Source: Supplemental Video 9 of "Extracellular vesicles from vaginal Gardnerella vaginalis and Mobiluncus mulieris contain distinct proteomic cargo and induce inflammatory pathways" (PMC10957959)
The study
The authors isolate extracellular vesicles from cultures of three vaginal bacteria (Lactobacillus crispatus, Gardnerella vaginalis, Mobiluncus mulieris), analyse their proteins, and test how human cervical and vaginal epithelial cells and immune cells respond to them.

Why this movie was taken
It belongs to a live-imaging set pairing each vesicle type, or a culture-medium control, with each epithelial cell type. Here, M. mulieris vesicles were added to human vaginal epithelial cells (VK2/E6E7 line) in a glass-bottom dish, 10^9 vesicles per dish with 2 x 10^5 cells plated. Green: cells stained with Cytopainter live-cell dye. Red: vesicles labelled with rhodamine B isothiocyanate. Single panel, confocal microscope, temperature-controlled chamber. Filming is stated to cover 30 min to 1 h after vesicle addition, one image per minute, played at 6 frames per second; the file has 46 frames, more than that interval implies, so exact frame timing is uncertain. No clock or scale bar is visible in the frames supplied.

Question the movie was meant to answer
Where is the red vesicle label relative to the green cells, and does this change during the recording?

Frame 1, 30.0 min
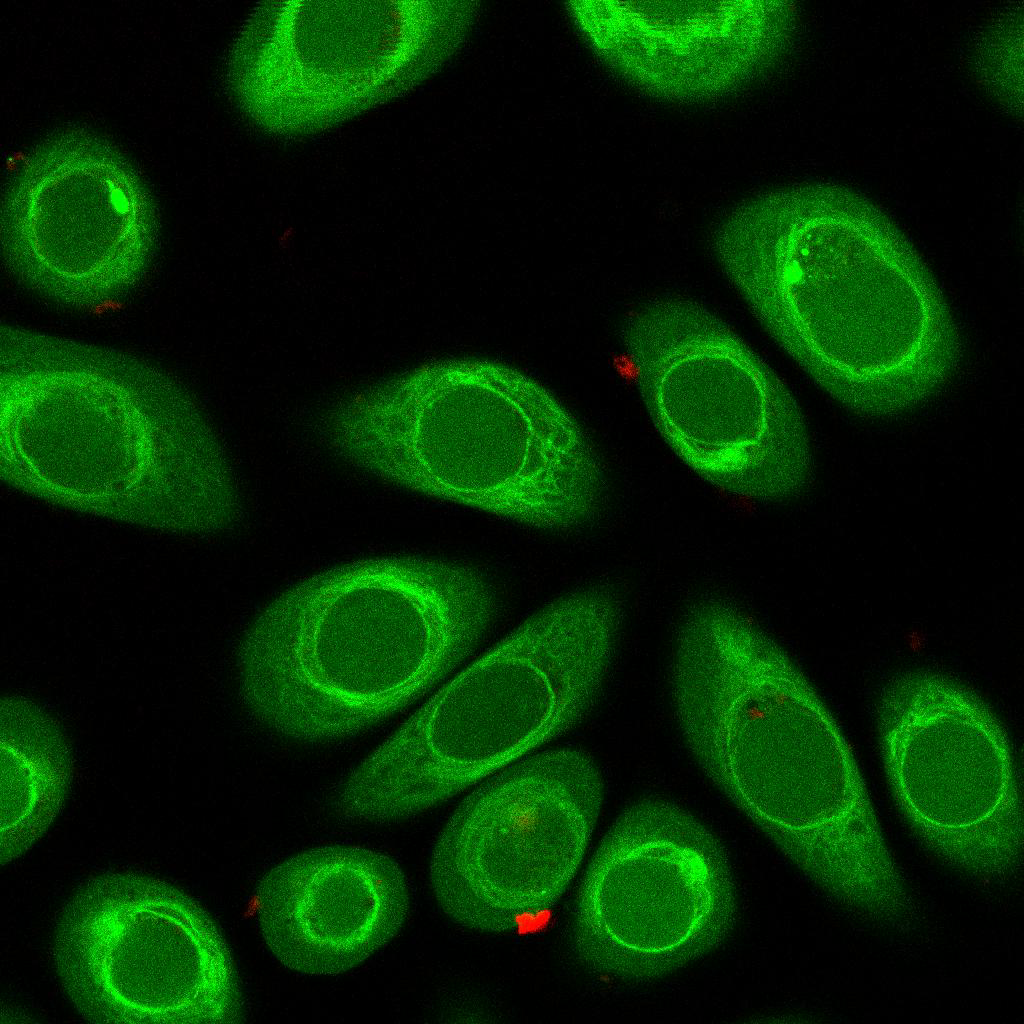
The system is a sparse layer of human vaginal epithelial cells (VK2) meeting vesicles shed by *Mobiluncus mulieris*, a bacterium associated with bacterial vaginosis. In the vagina, such cells form a barrier and sense microbial products. Bacterial vesicles carry proteins and other cargo, and in other epithelia they can signal from the cell surface, fuse with the membrane or enter by endocytosis. The movie asks which location the rhodamine label occupies here, and whether it shifts.

The cells look intact: smooth-edged, rounded to spindle-shaped, with large nuclei. Cytopainter concentrates in a rim around each nucleus and in a perinuclear meshwork, probably nuclear envelope and endoplasmic reticulum, with weaker staining through the cytoplasm and nucleus.

Thirty minutes after addition, vesicle label is scarce and mostly outside or against cell margins. The strongest patch abuts one cell in the lower cluster, and smaller ones sit beside a few others or in the gaps. Single vesicles are generally below optical resolution, so these micrometre-scale patches are probably aggregates. Faint label also overlies a few cells, including at the nuclear edge of a spindle-shaped one; one optical plane cannot firmly separate internalized vesicles from those lying just above or below. Most cells show no clear label, and any earlier binding went unrecorded.

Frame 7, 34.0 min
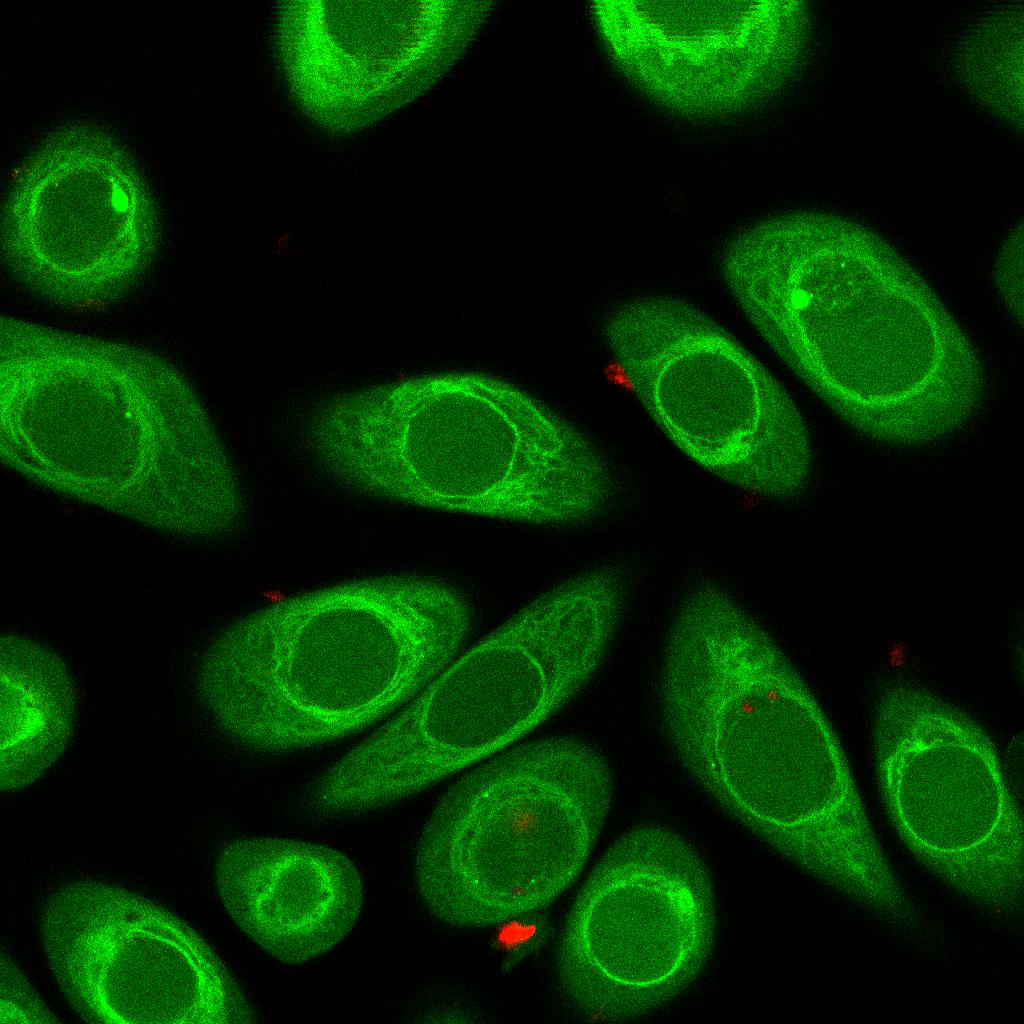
The epithelial cells are crawling, so contacts between vesicle patches and cells shift mainly because the cells move. Neighbours travel in different directions, ruling out stage drift: the oval cell of the lower cluster and the small round cell beside it move outward, the latter becoming teardrop-shaped, while the large upper cell moves the opposite way. Such reshaping probably reflects actin-driven protrusion and myosin contraction, and gives no sign of acute vesicle toxicity.

The patch beside the small cell fades early, while another gradually appears on the oval cell's margin. Either could have been bound, released or carried through the focal plane, so this is not evidence of uptake. The brightest patch stays near its cell, now with faint Cytopainter-stained material beside it, possibly a thin protrusion or shed membrane.

Two puncta at the spindle-shaped cell's nuclear edge persist and shift slightly with it, favouring attachment or internalization over free-floating label. Overall, most label remains peripheral.

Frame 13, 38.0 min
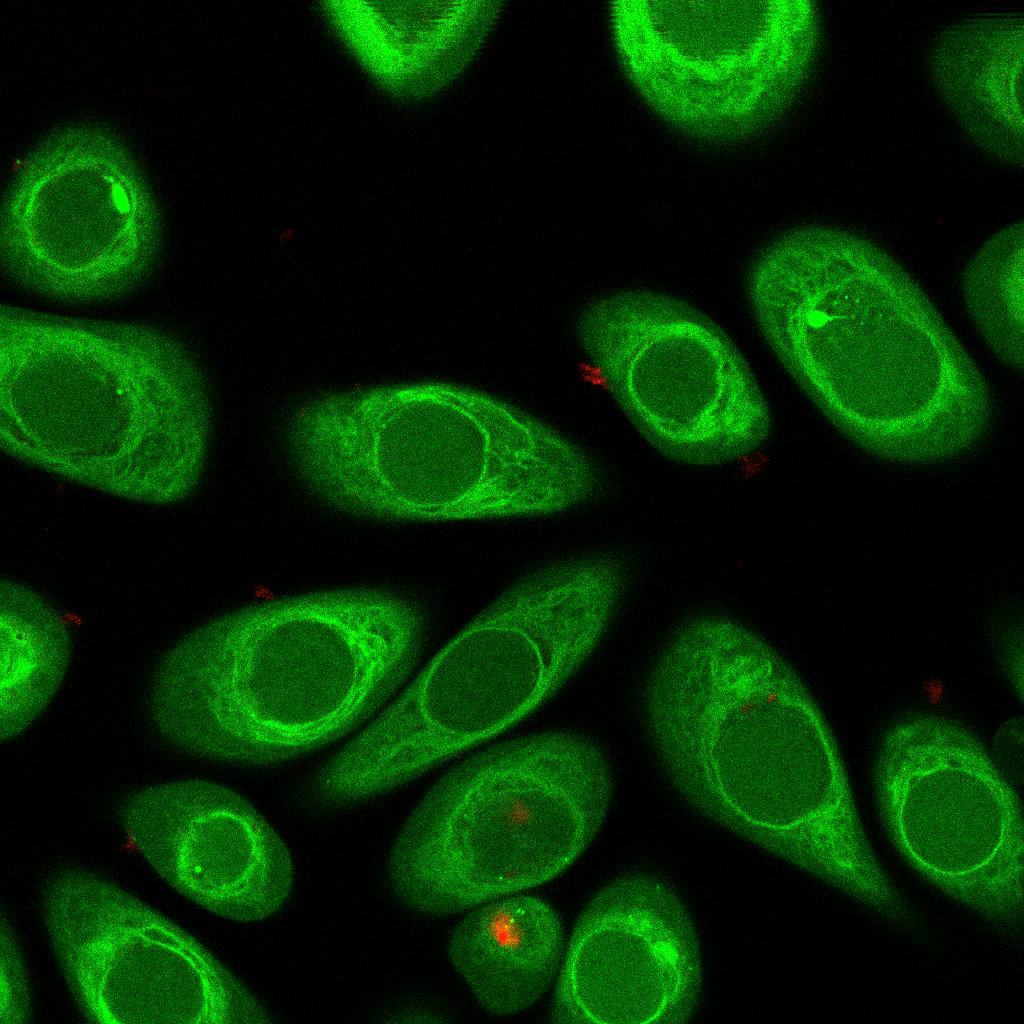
A small Cytopainter-stained body enlarges around the brightest vesicle patch, so label that looked extracellular now lies within a cell-like outline. The patch hardly moves while the body grows from a sliver to a rounded profile over several frames. Most likely a small cell, or a large bleb or cell fragment, is rising or spreading into the optical plane with vesicles already on or in it; engulfment during this interval is possible but not shown. No clear nuclear rim identifies it as a whole cell. Thin, ragged stained material beside the body disappears as it rounds, and could be short protrusions or retraction fibres at its edge.

Elsewhere, vesicles appear attached to moving cells: the narrow cell carries a patch at each end as it shifts, while isolated label in a gap stays almost still. New patches appear at the margins of two cells, but the oval cell advances past its own patch, suggesting looser or substrate-anchored contact. The spindle-shaped cell's puncta remain at its nuclear edge, though dimmer. A fainter punctum also persists at the nuclear edge of the oval-nucleated cell in the lower cluster and moves with that cell, so it too is probably cell-associated.

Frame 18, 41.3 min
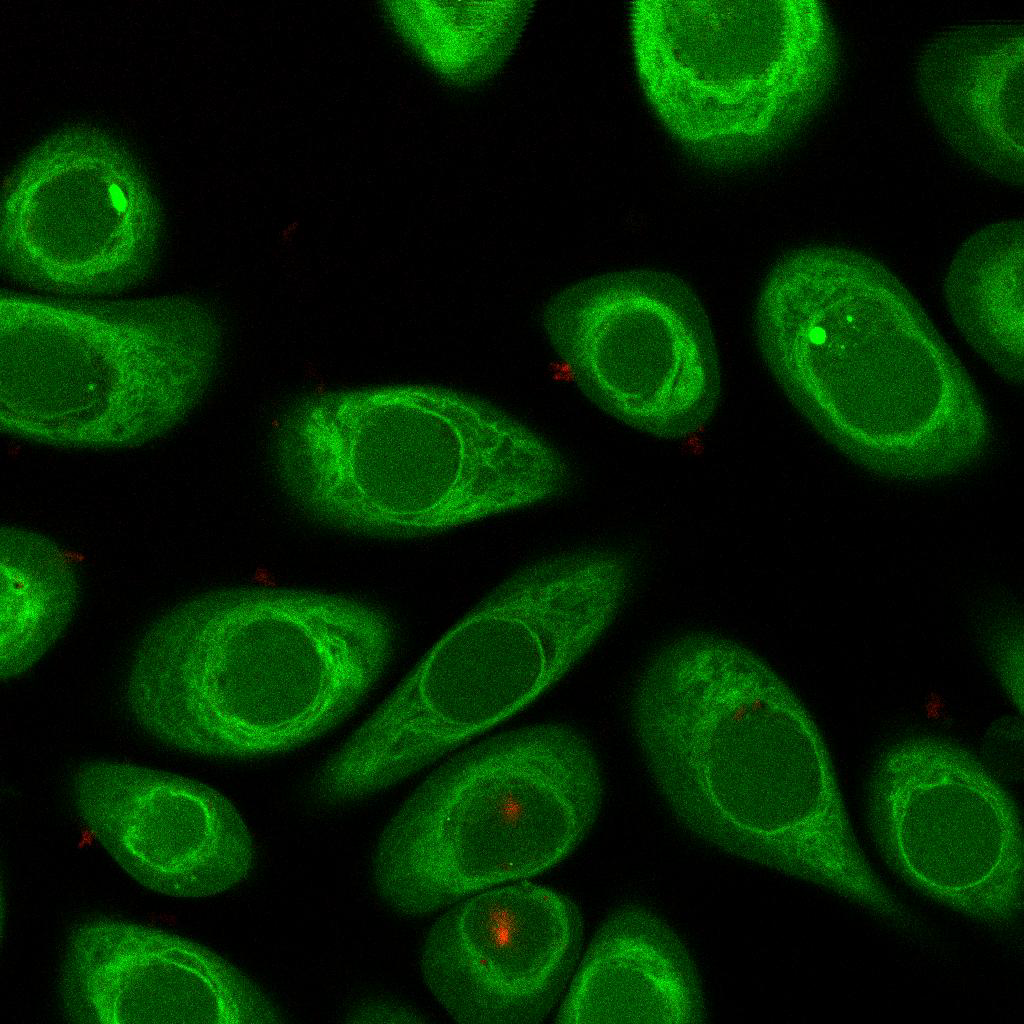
The small body in the lower cluster is a whole epithelial cell: a nuclear rim has appeared and widened as its outline expanded, which corrects my suggestion of a bleb or fragment. This sequence fits an optical plane passing from the cell's edge toward the nucleus, probably as the cell rises or rounds up; isolated label in the open gap stays equally visible, so a general focus drift is unlikely. The brightest vesicle label now overlies the nuclear area, but it blurs and loses about a third of its signal as the nuclear section arrives. It was sharper when the plane only grazed the cell, so it probably lies at or near the cell surface rather than in the nucleus. A fainter, blurred patch still overlies the nucleus of the oval-nucleated cell above.

Most margin-bound vesicles still travel with their cells. The narrow cell shortens and moves with patches at both ends, and the teardrop-shaped cell carries one at its leading side, consistent with adhesion. The patch above the oval cell again lags as that cell slides past. The spindle-shaped cell's two puncta are faint but keep their place at its nuclear edge, making an endosome-like compartment plausible but unproven.

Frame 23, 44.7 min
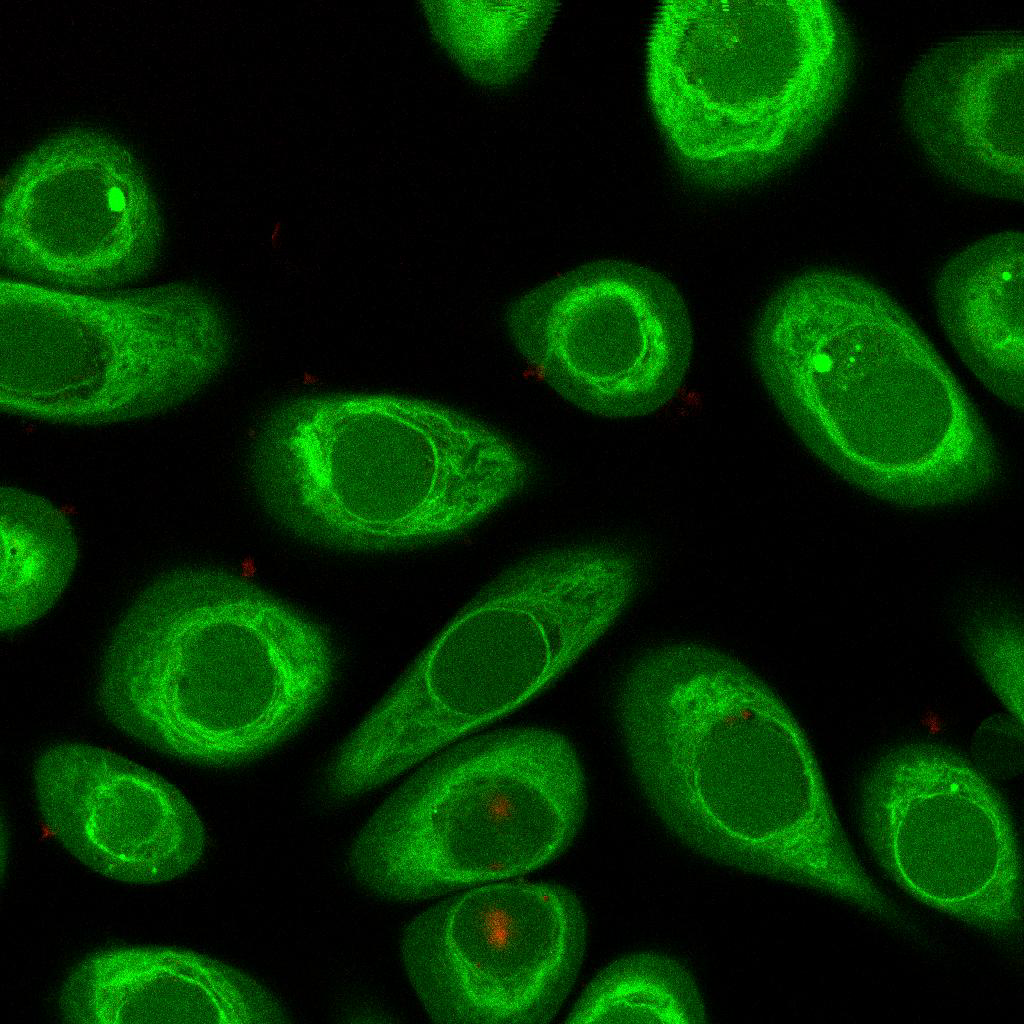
The epithelial cells keep moving and reshaping while most vesicle patches stay on their margins, so this interval supports adhesion more than new uptake. The oval cell retracts its pointed end and rounds up; its patch follows only partway yet still touches the margin, which fits a tether or loose contact better than fixation to the glass. The teardrop-shaped cell moves with its patch still at the leading side. The narrow cell also rounds and keeps both patches, but the one now overlapping its edge loses more than half its signal; entry, release or movement out of the plane would look alike there.

In the lower cluster, the small cell's outline and nuclear rim widen further, while its vesicle label softens. The label over the neighbouring nucleus shifts with that nucleus. Both deposits are probably cell-associated, and their blur could place them above or below the optical plane rather than inside nuclei.

The spindle-shaped cell's puncta move with its nuclear edge, and from about 43 min a small space that excludes Cytopainter lies beside the sharper punctum. That pairing makes a membrane-bound compartment more plausible, though a fold of the cell surface would also exclude the dye.

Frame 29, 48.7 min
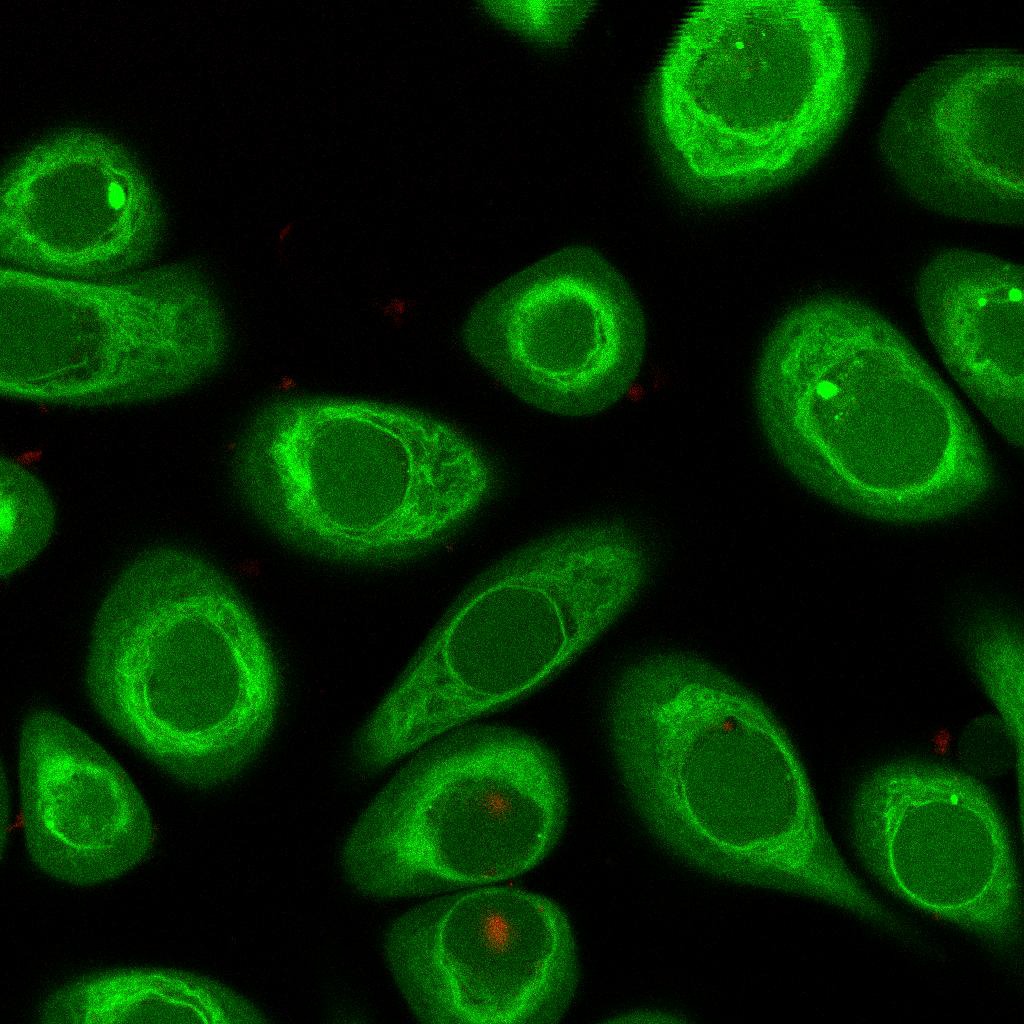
The epithelial cells continue to crawl and reshape, and their movement now separates carried vesicle patches from those left behind. The oval cell narrows and withdraws, so its former margin patch stays nearly still across a widening gap and loses about two-thirds of its signal. It was therefore only loosely attached or has come free, which weakens my tether idea. By contrast, patches beside the teardrop-shaped cell and one end of the narrow cell travel with their margins, consistent with adhesion. The narrow cell's other patch is no longer distinct; release, uptake or loss from the optical plane could explain that. A loose aggregate appears in the open gap at 48.7 min only, probably unbound label drifting through.

In the spindle-shaped cell, the blurrier punctum fades and one compact spot remains, keeping its place at the nuclear edge while the Cytopainter-free space beside it roughly doubles in area. This remains the best candidate for internalized label, probably in a swelling vacuole or endosome, though unproven.

In the lower cluster, both nuclei shift while the blurred label over them moves less. Label fixed inside a nucleus should have kept pace, so nuclear entry looks less likely than label on the cell surface or just above or below the plane.

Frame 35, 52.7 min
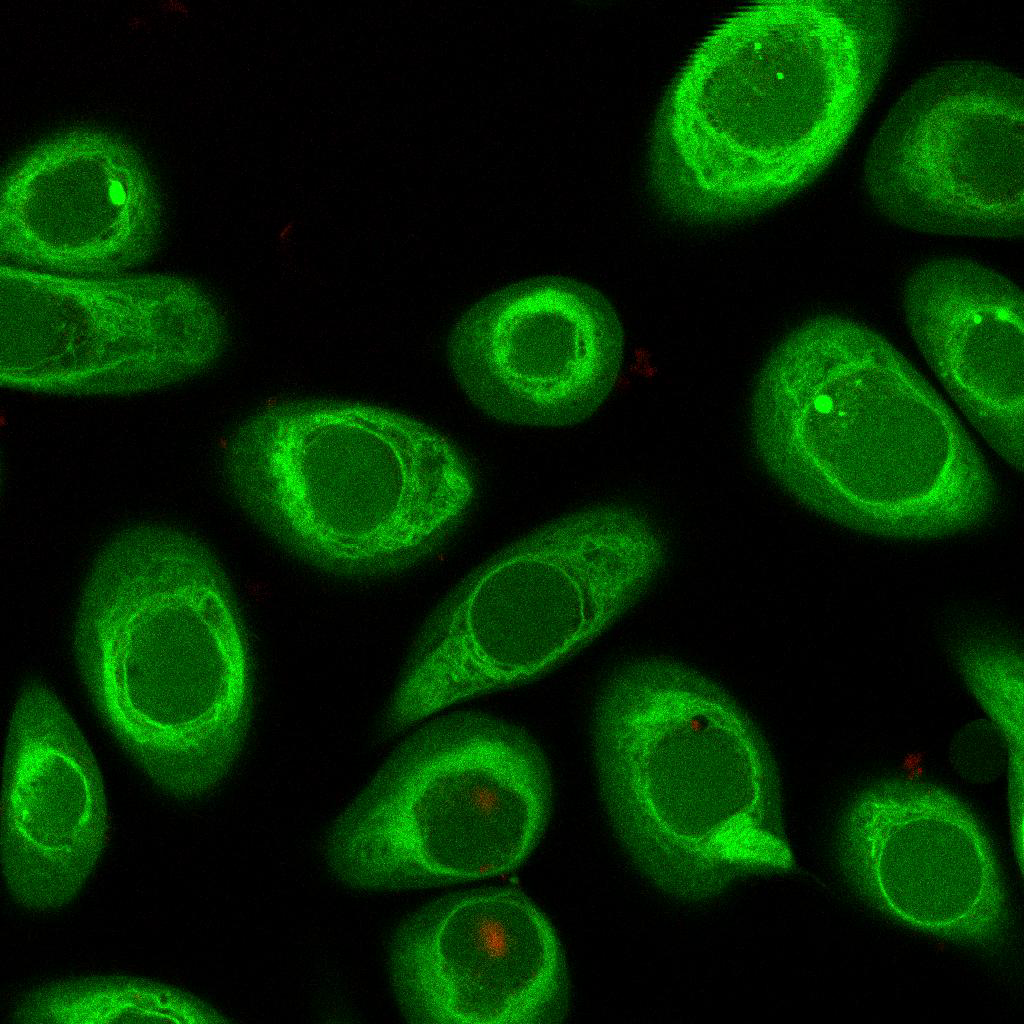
The spindle-shaped epithelial cell releases its trailing end and pulls it in. Its long tail first thins, then over the last two frames collapses into a blunt, bright stub with a faint thread beyond it, probably a retraction fibre. In other crawling cells, such recoil follows loss of rear adhesions under myosin contraction; the brightness probably reflects ER and cytoplasm packed into a smaller space.

The vesicle spot stays at this cell's nuclear edge as nucleus and body shift, and the space excluding Cytopainter beside it keeps enlarging and darkening. That strengthens the case for a vacuole or endosome, though a pocket in the cell surface remains possible.

In the lower cluster, the upper cell's blurred deposit shifts in the same direction as its nucleus, again a little less far, which argues for association with the cell rather than the glass; the lower one remains ambiguous. Elsewhere, the formerly narrow cell, now round, crawls away while its remaining patch stays just off its margin, so contact is loose or held by something unstained. The cell at the spindle-shaped cell's tail side keeps its margin patch as it moves. No widespread redistribution into cells is visible.

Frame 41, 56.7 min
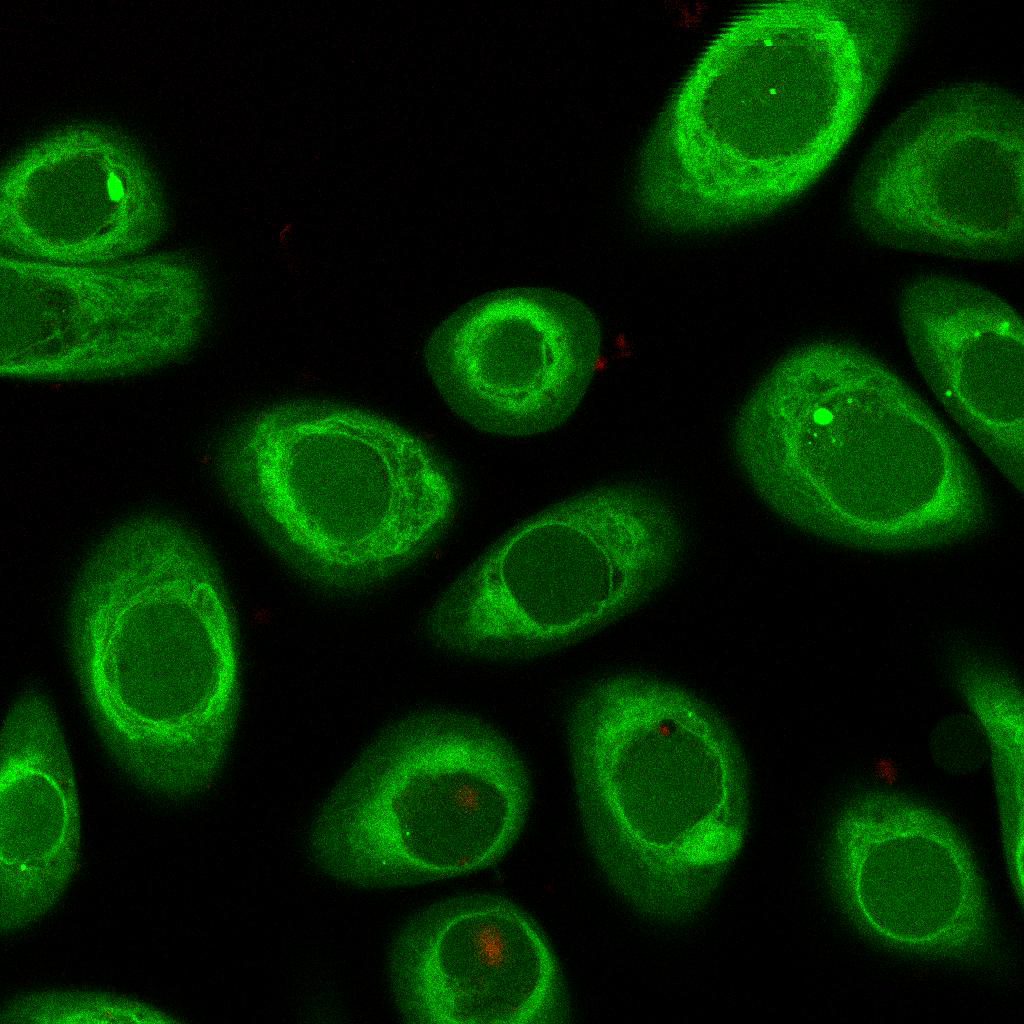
The central elongated epithelial cell now retracts its rear. Its pointed tail withdraws mainly between 53.3 and 54.7 min, while the nucleus and opposite end advance, then the cell settles into a shorter ellipse. This fits rear-adhesion release followed by myosin-driven contraction. The neighbouring cell, which recoiled earlier, absorbs its retracted tail into a rounded bulge; its bright, dense contents have only begun to redisperse.

In that neighbour, the vesicle spot occupies the edge of a clearer, round dark space at the nuclear edge. Spot, space and nucleus travel together, making a vacuole or enlarged endosome more plausible, though a surface invagination remains possible.

The formerly narrow, now round cell is followed by its patch as it moves, with a compact spot now touching its margin, so the patch is probably tethered. The lower-right cell also carries its margin patch. The faint patch that the oval cell left behind drifts along that cell's flank, by about a quarter of a nuclear diameter, while the cell itself moves little and isolated label in the open gap stays put. It is therefore not fixed to the glass and may be loose or held on unstained cell processes.

The blurred deposit in the cluster's upper cell largely follows its nucleus, supporting cell association, but its depth remains unresolved. No general shift of label inward is visible.

